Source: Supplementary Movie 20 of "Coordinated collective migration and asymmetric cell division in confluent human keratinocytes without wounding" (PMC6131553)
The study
The authors grow sheets of HaCaT cells, a human epidermal keratinocyte line, deprive them of serum, give serum back, and study how the cells move and divide and how the daughter cells behave.

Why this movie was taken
It compares cells sorted by lysosome content. After 2 days without serum and 40 h with serum, cells were stained with LysoTracker Green (LTG, a dye for acidic compartments such as lysosomes), sorted by flow cytometry into LTG (High) and LTG (Low), and plated on collagen IV-coated glass at a density giving small colonies. Four labelled panels: LTG (High) top left; LTG (Low) top right; LTG (High) + GPN bottom left; LTG (High) + vacuolin-1 bottom right. GPN and vacuolin-1 are lysosome-targeting drugs. Images are grey DIC, with no fluorescence shown; each panel is stitched from 4 x 4 fields (20x objective), so tile seams are visible. The printed clock runs from 0 to 1184 min over 38 frames, about 32 min apart. Scale not given.

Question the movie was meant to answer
How do the cells and colonies in each of the four conditions behave over about 20 h?

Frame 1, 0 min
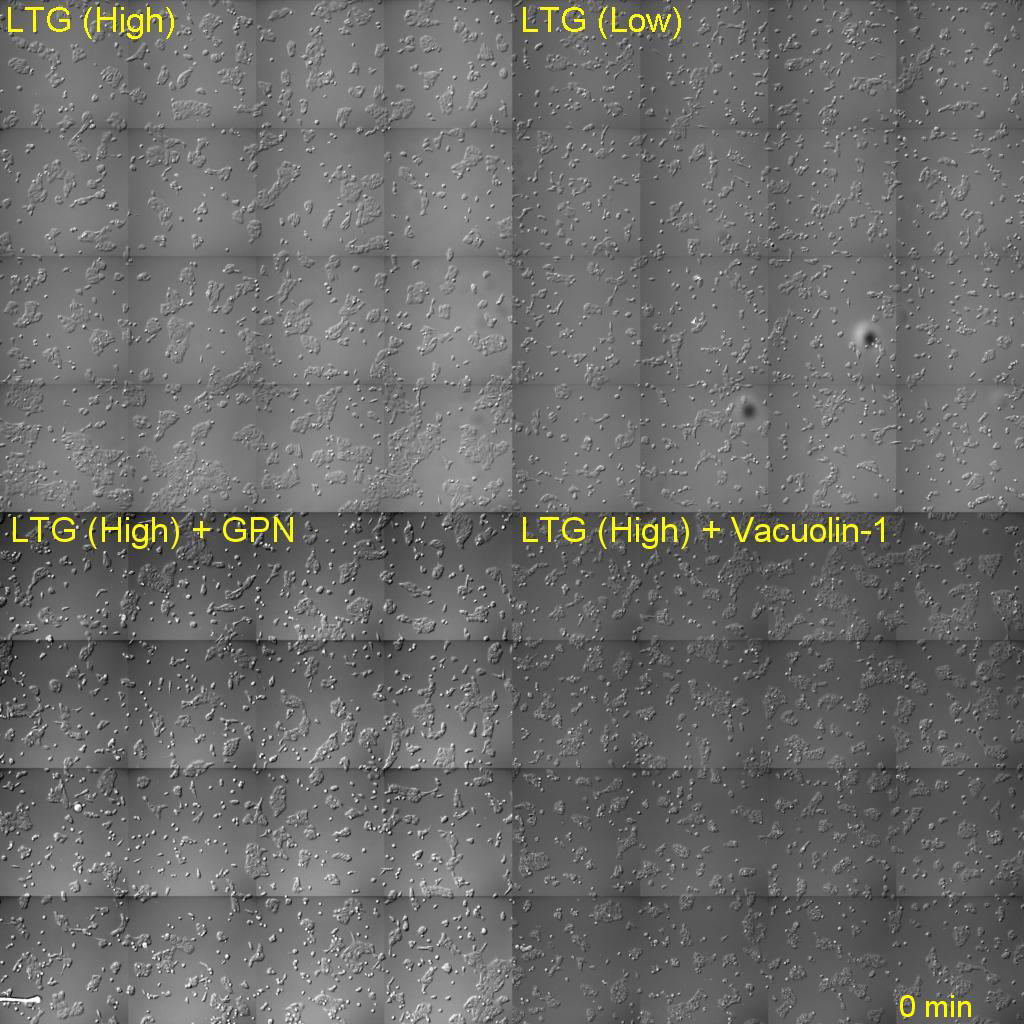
HaCaT keratinocytes are held together by cadherin junctions and desmosomes, and they crawl by gripping collagen IV, a basement-membrane protein, through integrins while actin pushes the leading edge forward. Lysosomes could affect this by recycling integrins and junction proteins, supplying membrane through exocytosis, or signalling growth through mTORC1. The experiment asks whether lysosome content goes with different colony behaviour, and whether disturbing lysosomes alters it. GPN was long thought to rupture lysosomes after cleavage by cathepsin C, but in other cells it raised lysosomal and cytosolic pH and released ER calcium without either (PMC6382017). Vacuolin-1 swells endolysosomes and, in cancer cells, slows integrin recycling and focal-adhesion turnover (PMC7946642).

The cells have already attached, and the two sorted populations already differ. LTG (High) cells form many flat, cohesive islands among scattered singles, most crowded toward one edge of the well, while LTG (Low) cells sit mostly as singles, short chains and small clumps. Both cover a similar share of the substrate, a little under half, so the difference is in clustering rather than plain sparseness. The Low cells may join or spread less well, but cell size, handling during sorting or an earlier start to High gathering could also explain this. Under GPN, islands coexist with many compact, rounded cells, which are probably poorly attached, dividing or dying; a still frame cannot say which. With vacuolin-1 the cells have also built islands, some with a rough texture that could reflect swollen vacuoles, though this magnification cannot resolve them. Open substrate surrounds most colonies, leaving room to move, and movement itself cannot yet be judged.

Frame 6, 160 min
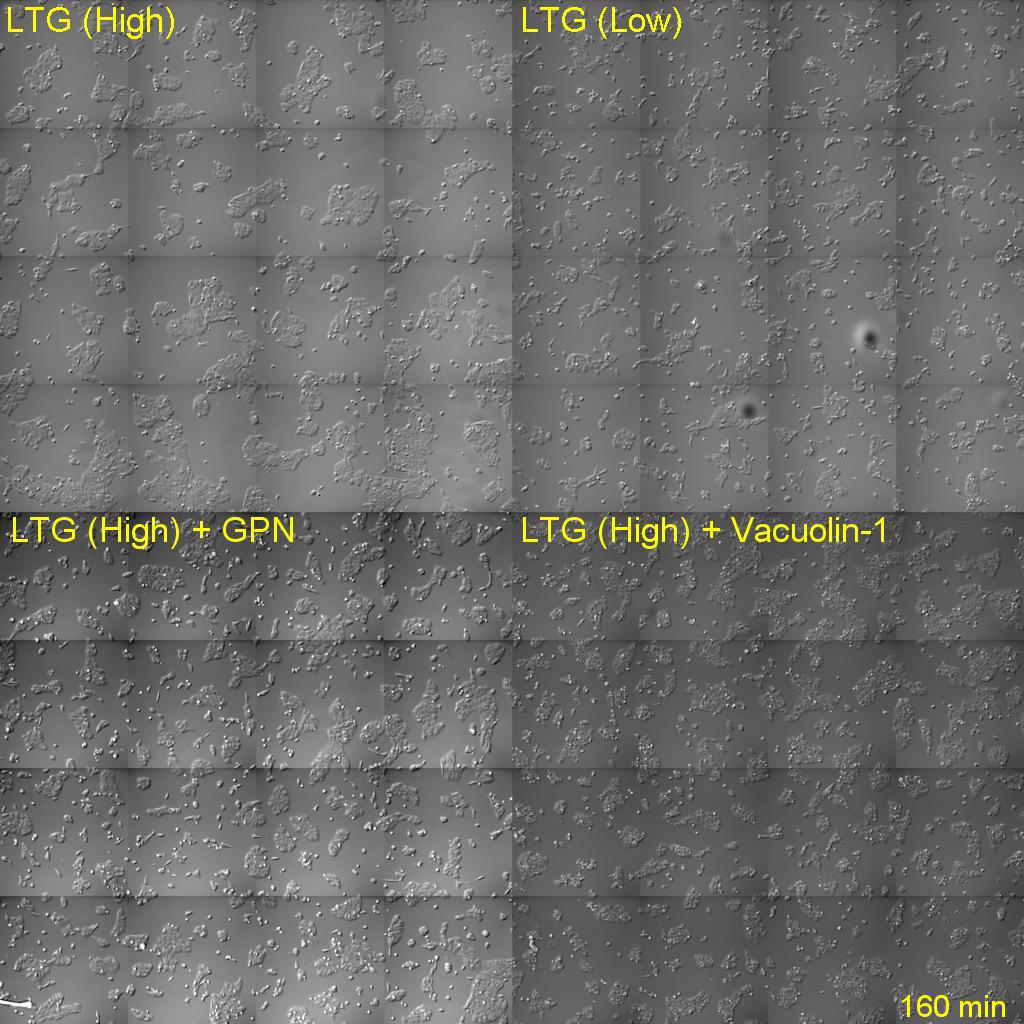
The LTG (High) keratinocytes are moving as cohesive groups and fusing. Over 160 min, many small islands become fewer, larger ones with wider bare collagen between them, for example a broad colony in the middle of the well where several separate clusters had been. HaCaT cells usually take about a day to double, so division could add little in this time. Crawling and capture on contact is the better explanation: lamellipodia bring neighbours together, and new cadherin junctions probably hold them.

LTG (Low) cells also gather into somewhat larger clumps, so they can move and adhere, but their groups stay smaller and many singles remain. They began with about the same cover as the High cells, so scarcity of neighbours does not explain this; they simply move less far, roughly two-thirds of the High distance in each half hour. Both drug-treated populations still merge locally, yet remain divided into many modest islands and already move only about a third as far as untreated High cells. Under GPN, numerous compact cells persist between the islands, while vacuolin-1 colonies look rougher. Lysosome disturbance may therefore slow collective movement from the start, but toxicity or poorer attachment could do the same.

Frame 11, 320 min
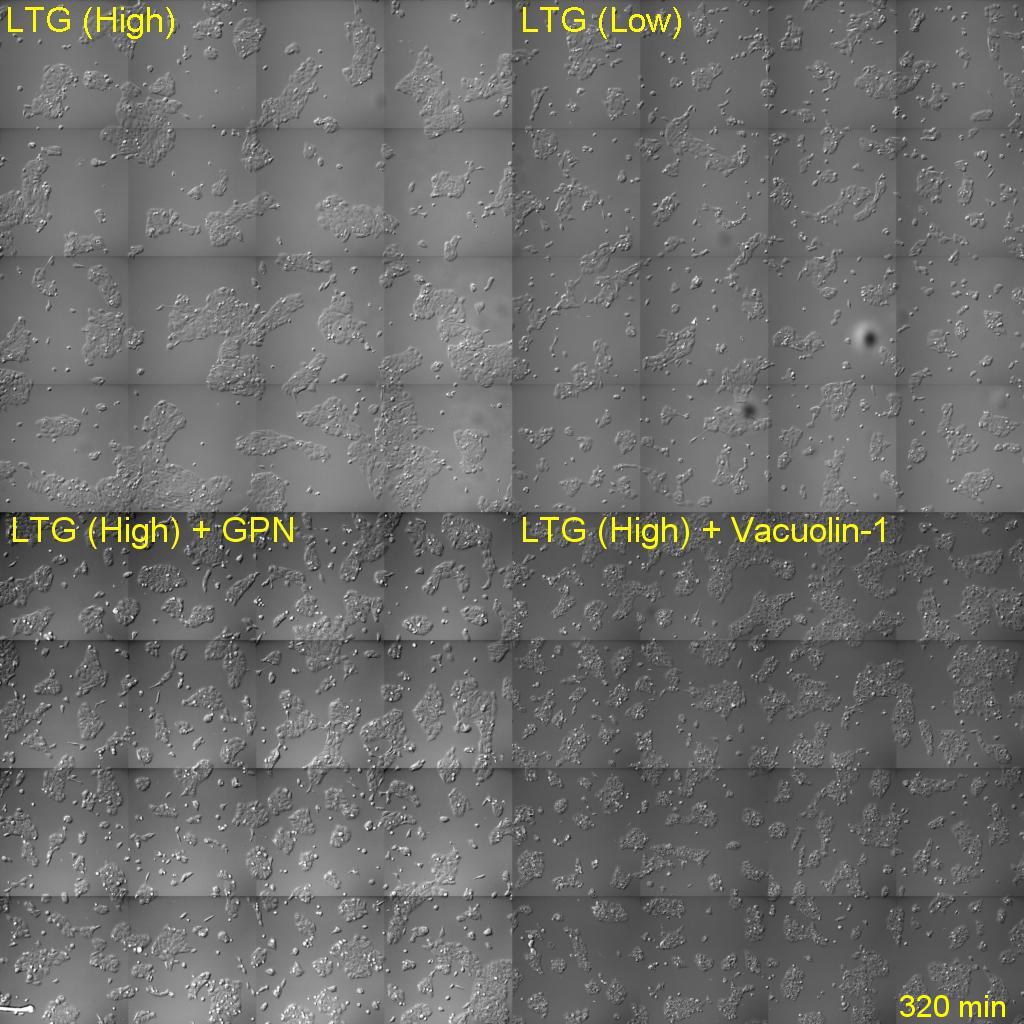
The LTG (High) keratinocytes keep migrating as cohesive groups, and whole colonies now change shape as they travel. The broad mid-well colony first joins the cluster below it through a neck of cells, then meets an elongated group approaching from the side. Other islands stretch into streaks, suggesting that leader cells pull followers through cell-cell junctions, although protrusions are not resolved here. Few single cells remain, and the bare collagen between colonies widens, so gathering still explains the coarsening better than division.

LTG (Low) cells also join into longer chains and larger clumps, so they are clearly motile and adhesive, but they remain more scattered.

Many islands under GPN and vacuolin-1 are still recognizable in almost the same places, including some with close neighbours, and they fuse mainly where they nearly touch. This strengthens the case that lysosome disturbance slows collective movement, probably through impaired adhesion turnover or membrane trafficking, but general drug toxicity could do the same.

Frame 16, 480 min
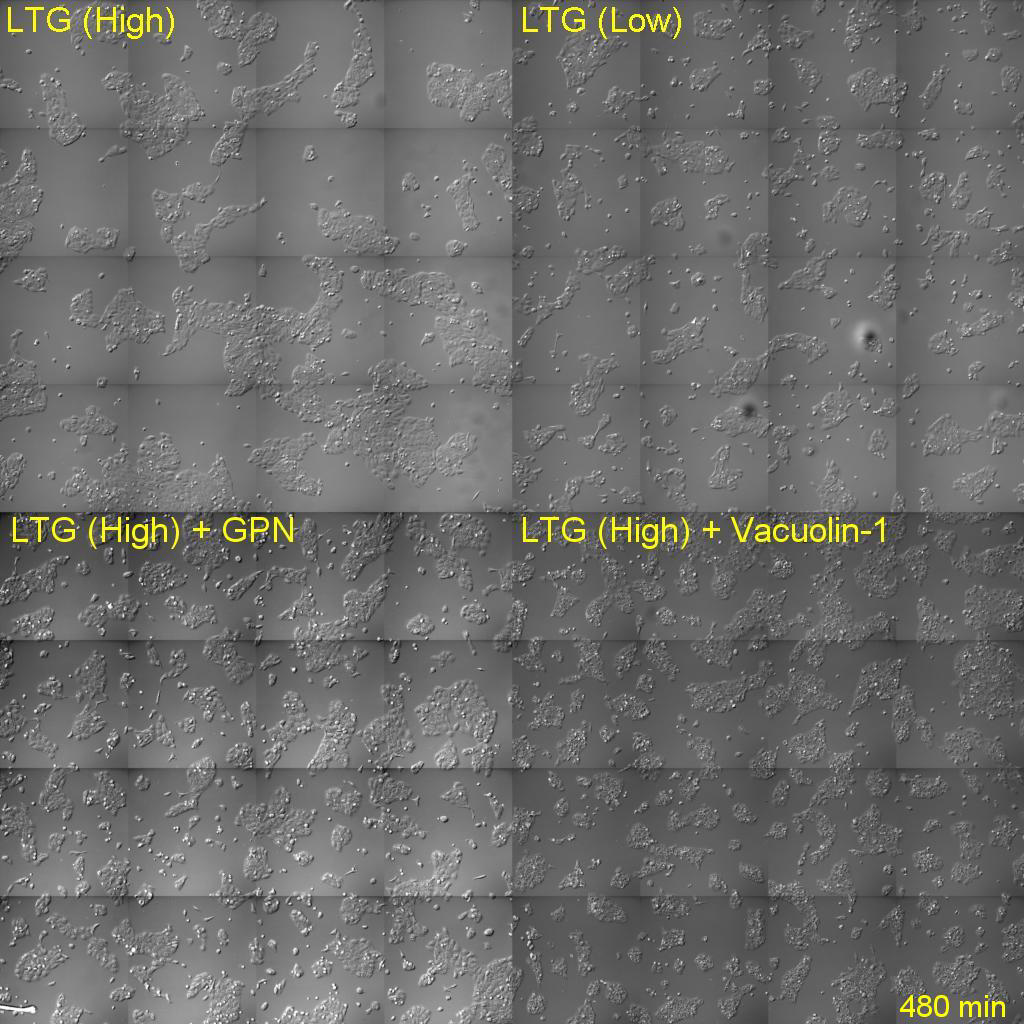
The LTG (High) keratinocytes are now linking their colonies into a network, and they keep remodelling them after fusion. The mid-well colony spreads sideways, takes in the neighbouring island, then joins the large mass below it, leaving a nearly continuous band of cells. The joining cells stay together, so their new contacts probably mature into load-bearing cadherin junctions. Colony shape is reversible: one long streak beside this mass shortens into a compact island as it meets a neighbour, which suggests that actomyosin contraction pulls the trailing cells in while cells at the front advance. The cells have also sped up, covering about one and a half times as much ground per half hour as at the start, perhaps because larger groups travel more persistently.

LTG (Low) cells have built several broad, flat islands from smaller clumps. This weakens my earlier suggestion that they join or spread poorly; slower movement fits better, since they travel only about half as far as High cells in the same time, and many singles remain.

Under GPN, neighbouring islands fuse into a few larger colonies, and vacuolin-1 cells merge locally, but many islands in both stay near their old positions. Junction formation therefore survives treatment, while long-distance travel seems more restricted.

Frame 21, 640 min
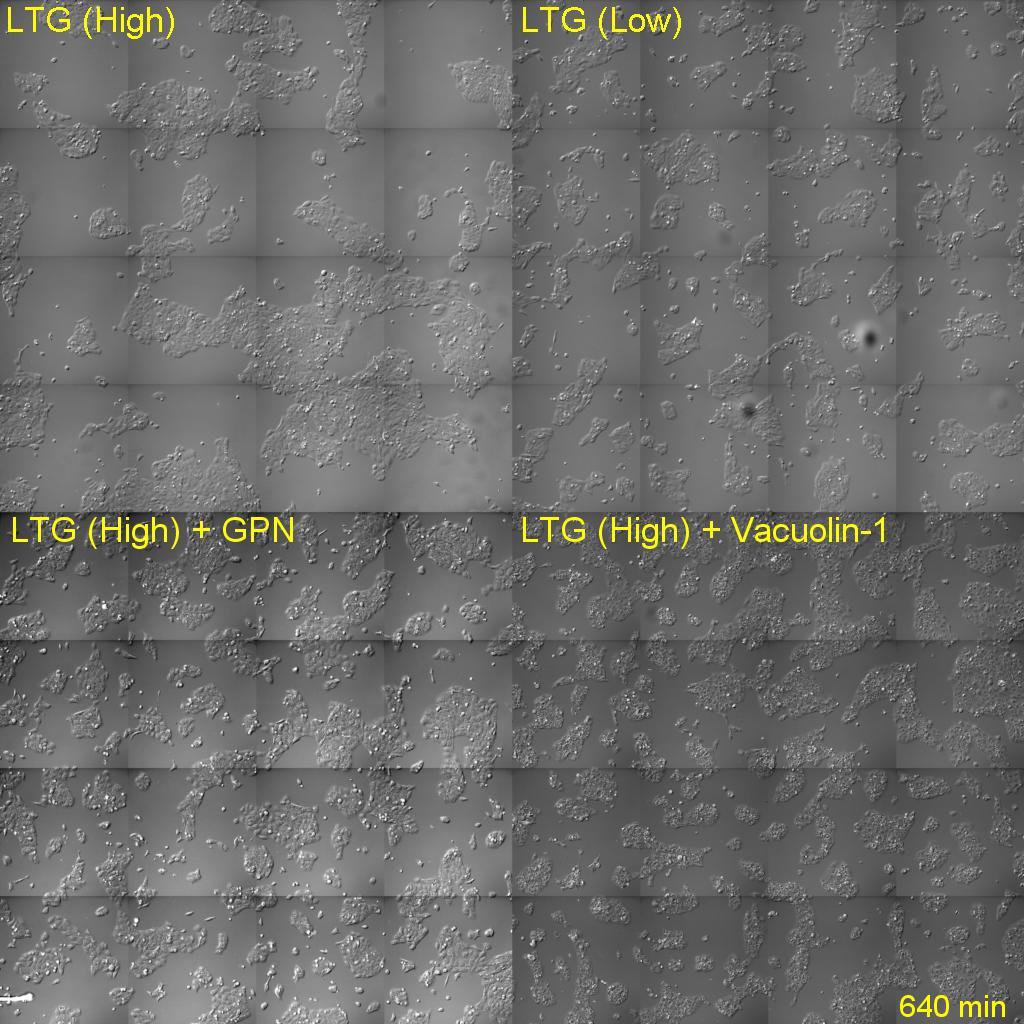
The LTG (High) keratinocytes are consolidating their network into a broad sheet. The island beside the mid-well band joins it, letting go of a small cluster on its far side, and the colony below merges into the central mass. A forked colony above stretches toward the band until only a narrow gap is left, and at the same time its long arm thins and snaps, leaving the tip behind as a small separate island while the stump retracts. Its cells are probably pulling in opposing directions, and a file a few cells wide cannot carry that load. The growing sheet still has wide bare collagen around it, which favours continued gathering; division may now contribute but cannot be resolved.

LTG (Low) cells enlarge several flat islands, yet remain spread among many small groups and singles.

GPN-treated cells are less static than I suggested: adjacent colonies fuse, and one rounded colony draws out into a streak and then links to neighbouring cells. They can therefore still pull and rearrange collectively, although many compact cells and separate islands remain. Vacuolin-1 colonies also build bridges, including an arched colony reaching its neighbour, but most islands barely travel. Treatment thus seems to limit the range of movement rather than abolish motility or adhesion.

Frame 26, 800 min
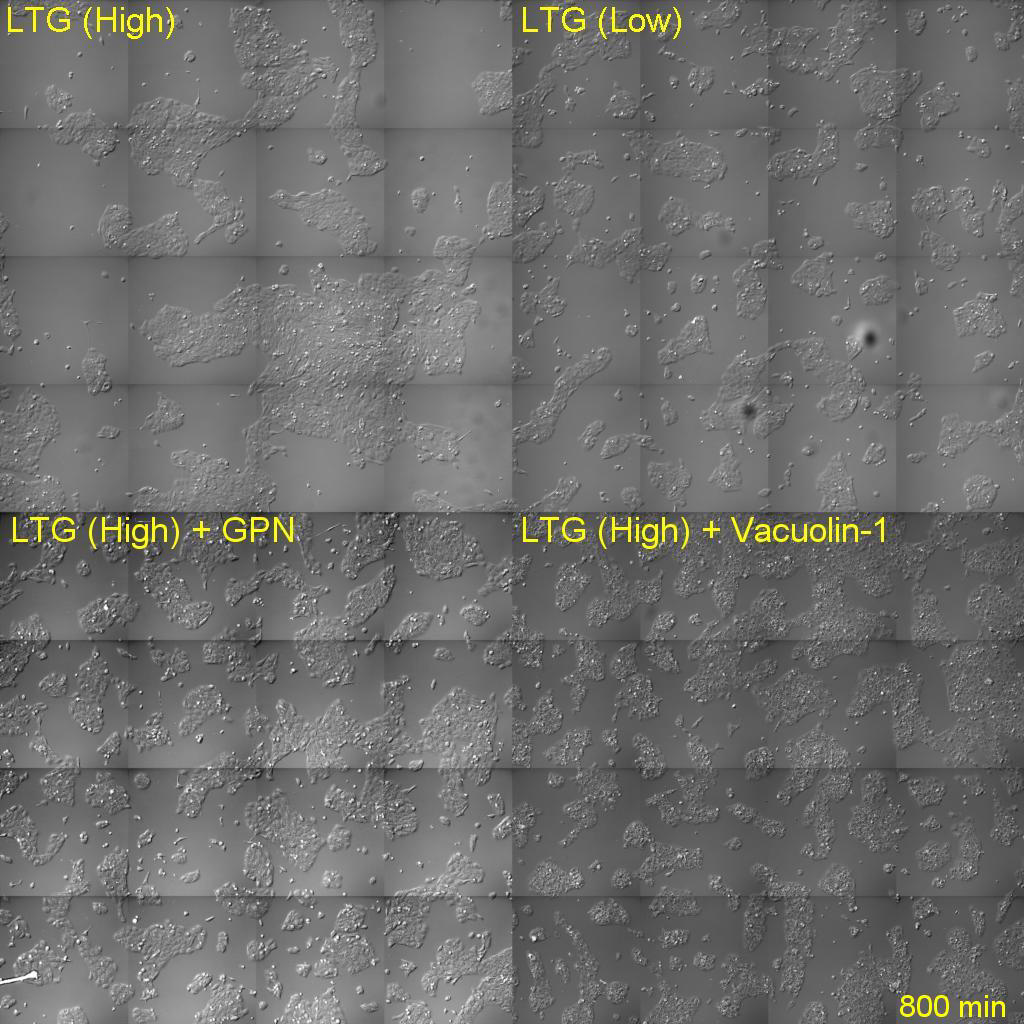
The LTG (High) keratinocytes now behave as a cohesive sheet: the mid-well band and the mass below it close most of the remaining gaps between them, while the band's projecting arm pulls into a broad, smooth-edged lobe. Cells on opposite sides of the sheet move toward its middle, so the fusing colonies are being drawn together. Fusion is probably followed by junction strengthening and tension along the free edge.

Contacts are not all permanent, though. The forked colony touches the band through a thin bridge at 672 min and has lost it by 704 min, and by 736 min it also breaks in two. Its lower part gathers with the compact island beside it, while its upper prong drifts up, is met by the large colony above and hangs from it as a stream. Traction can evidently outpull weak or young junctions, and one group can be shared out between two neighbours.

LTG (Low) cells also move collectively: separate clumps join into a long streak, and the arched colony takes in a clump at its far end. The difference from High cells is therefore one of degree.

GPN-treated neighbours fuse and round up into larger islands. Vacuolin-1 cells consolidate where they were already crowded, including the arched colony's surroundings, but most isolated islands stay near their places. That fits locally intact adhesion with limited travel.

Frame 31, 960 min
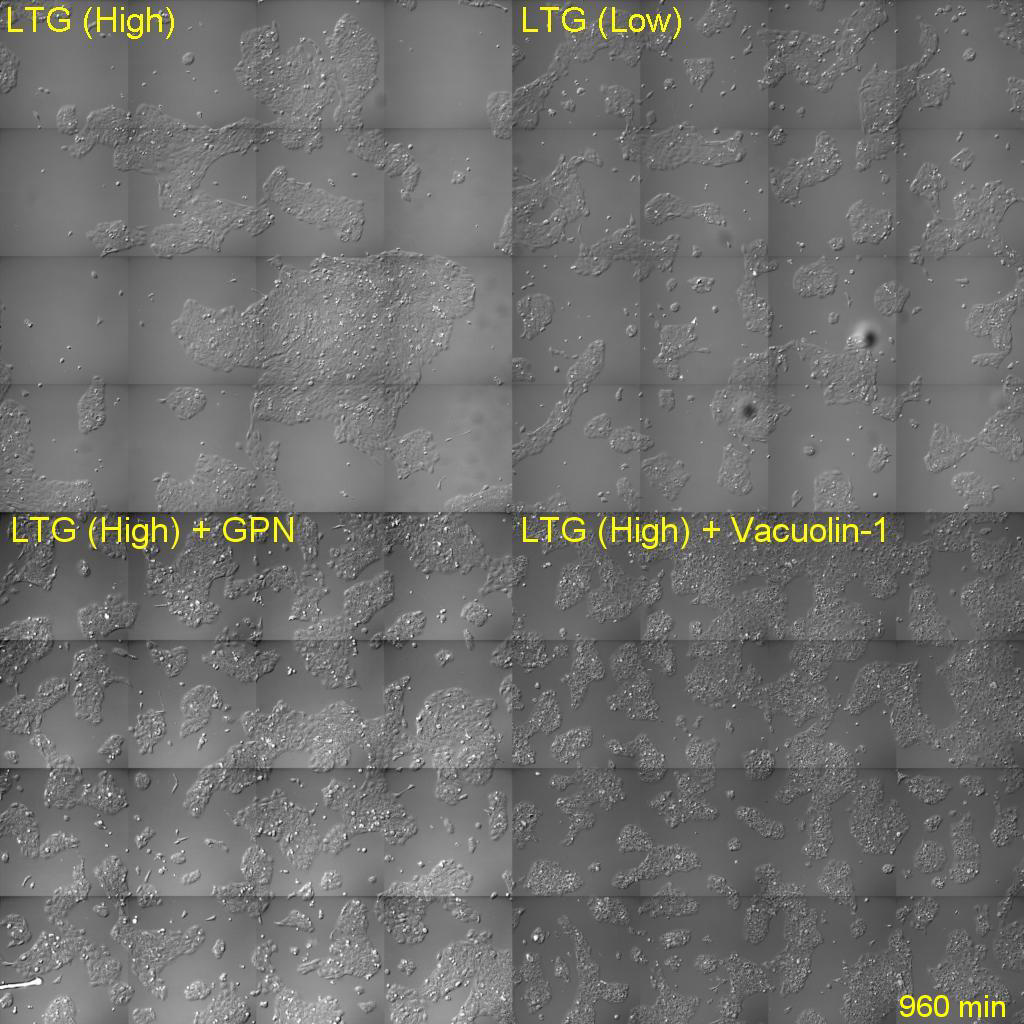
The LTG (High) keratinocytes are now pulling their sheet inward as well as enlarging it. Cells on its two sides still move toward each other, though less strongly than before. The mid-well mass draws back its side lobe, rounds its outer border and takes in the cluster at its upper corner, while a lower group hangs on by a narrow neck and a thin strand still runs to the colony beneath. Contraction across the sheet, passed through junctions, probably causes this. The total ground covered hardly changes, so cells are being redistributed rather than lost. Above it, the two streams merge into one broad colony, and nearby islands link into a branched network, although one side island joins this network and then pulls away again. The tapered colony shortens into a compact strip.

LTG (Low) cells join several neighbouring islands, but their arched colony is drawn out to a strand of cells at its crown, so traction also strains contacts here.

GPN-treated cells fuse with close neighbours and smooth the edges of their larger islands, though many small compact cells remain. Vacuolin-1 cells close short gaps between crowded islands, while isolated ones hardly travel, and both drug-treated populations now cover more substrate than at the start. Both still fit local remodelling with limited range, without separating lysosomal effects from general toxicity.

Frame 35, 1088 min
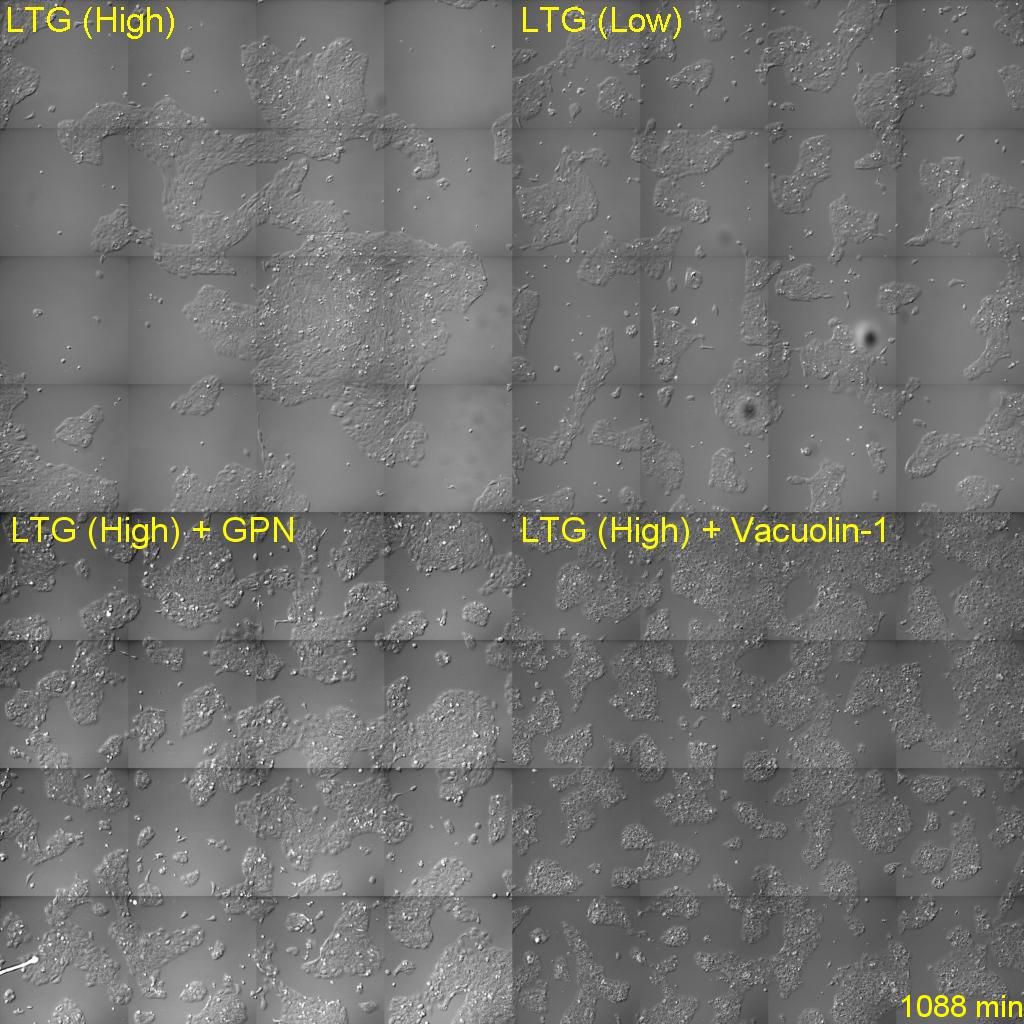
The LTG (High) keratinocytes now join their main sheet to the network above it, and the sheet has changed how it moves. Until now its two sides converged; now its cells share one direction and the whole sheet travels toward the network, its upper border advancing while its lower border follows. Cell movements have become about twice as aligned as they were at 640 to 800 min, perhaps because junctions let neighbours match their polarity. The compact strip reaches first the branched colony and then the sheet, leaving them in contact. The lower group is drawn into a broad lobe, but the strand to the colony below thins to a thread, so the same movement can recruit one neighbour and release another. The two-lobed upper colony becomes one compact block.

LTG (Low) cells also continue to gather: lower islands join into long bands, and one ragged colony becomes a smooth, broad sheet. Their coarsening is delayed rather than absent.

GPN-treated cells close the notch in their uppermost large colony, making a nearly round disc, and nearby colonies fuse, so collective contraction persists. Vacuolin-1 cells change least, filling short gaps while isolated islands mostly stay put. The two drugs therefore may not restrict movement equally.

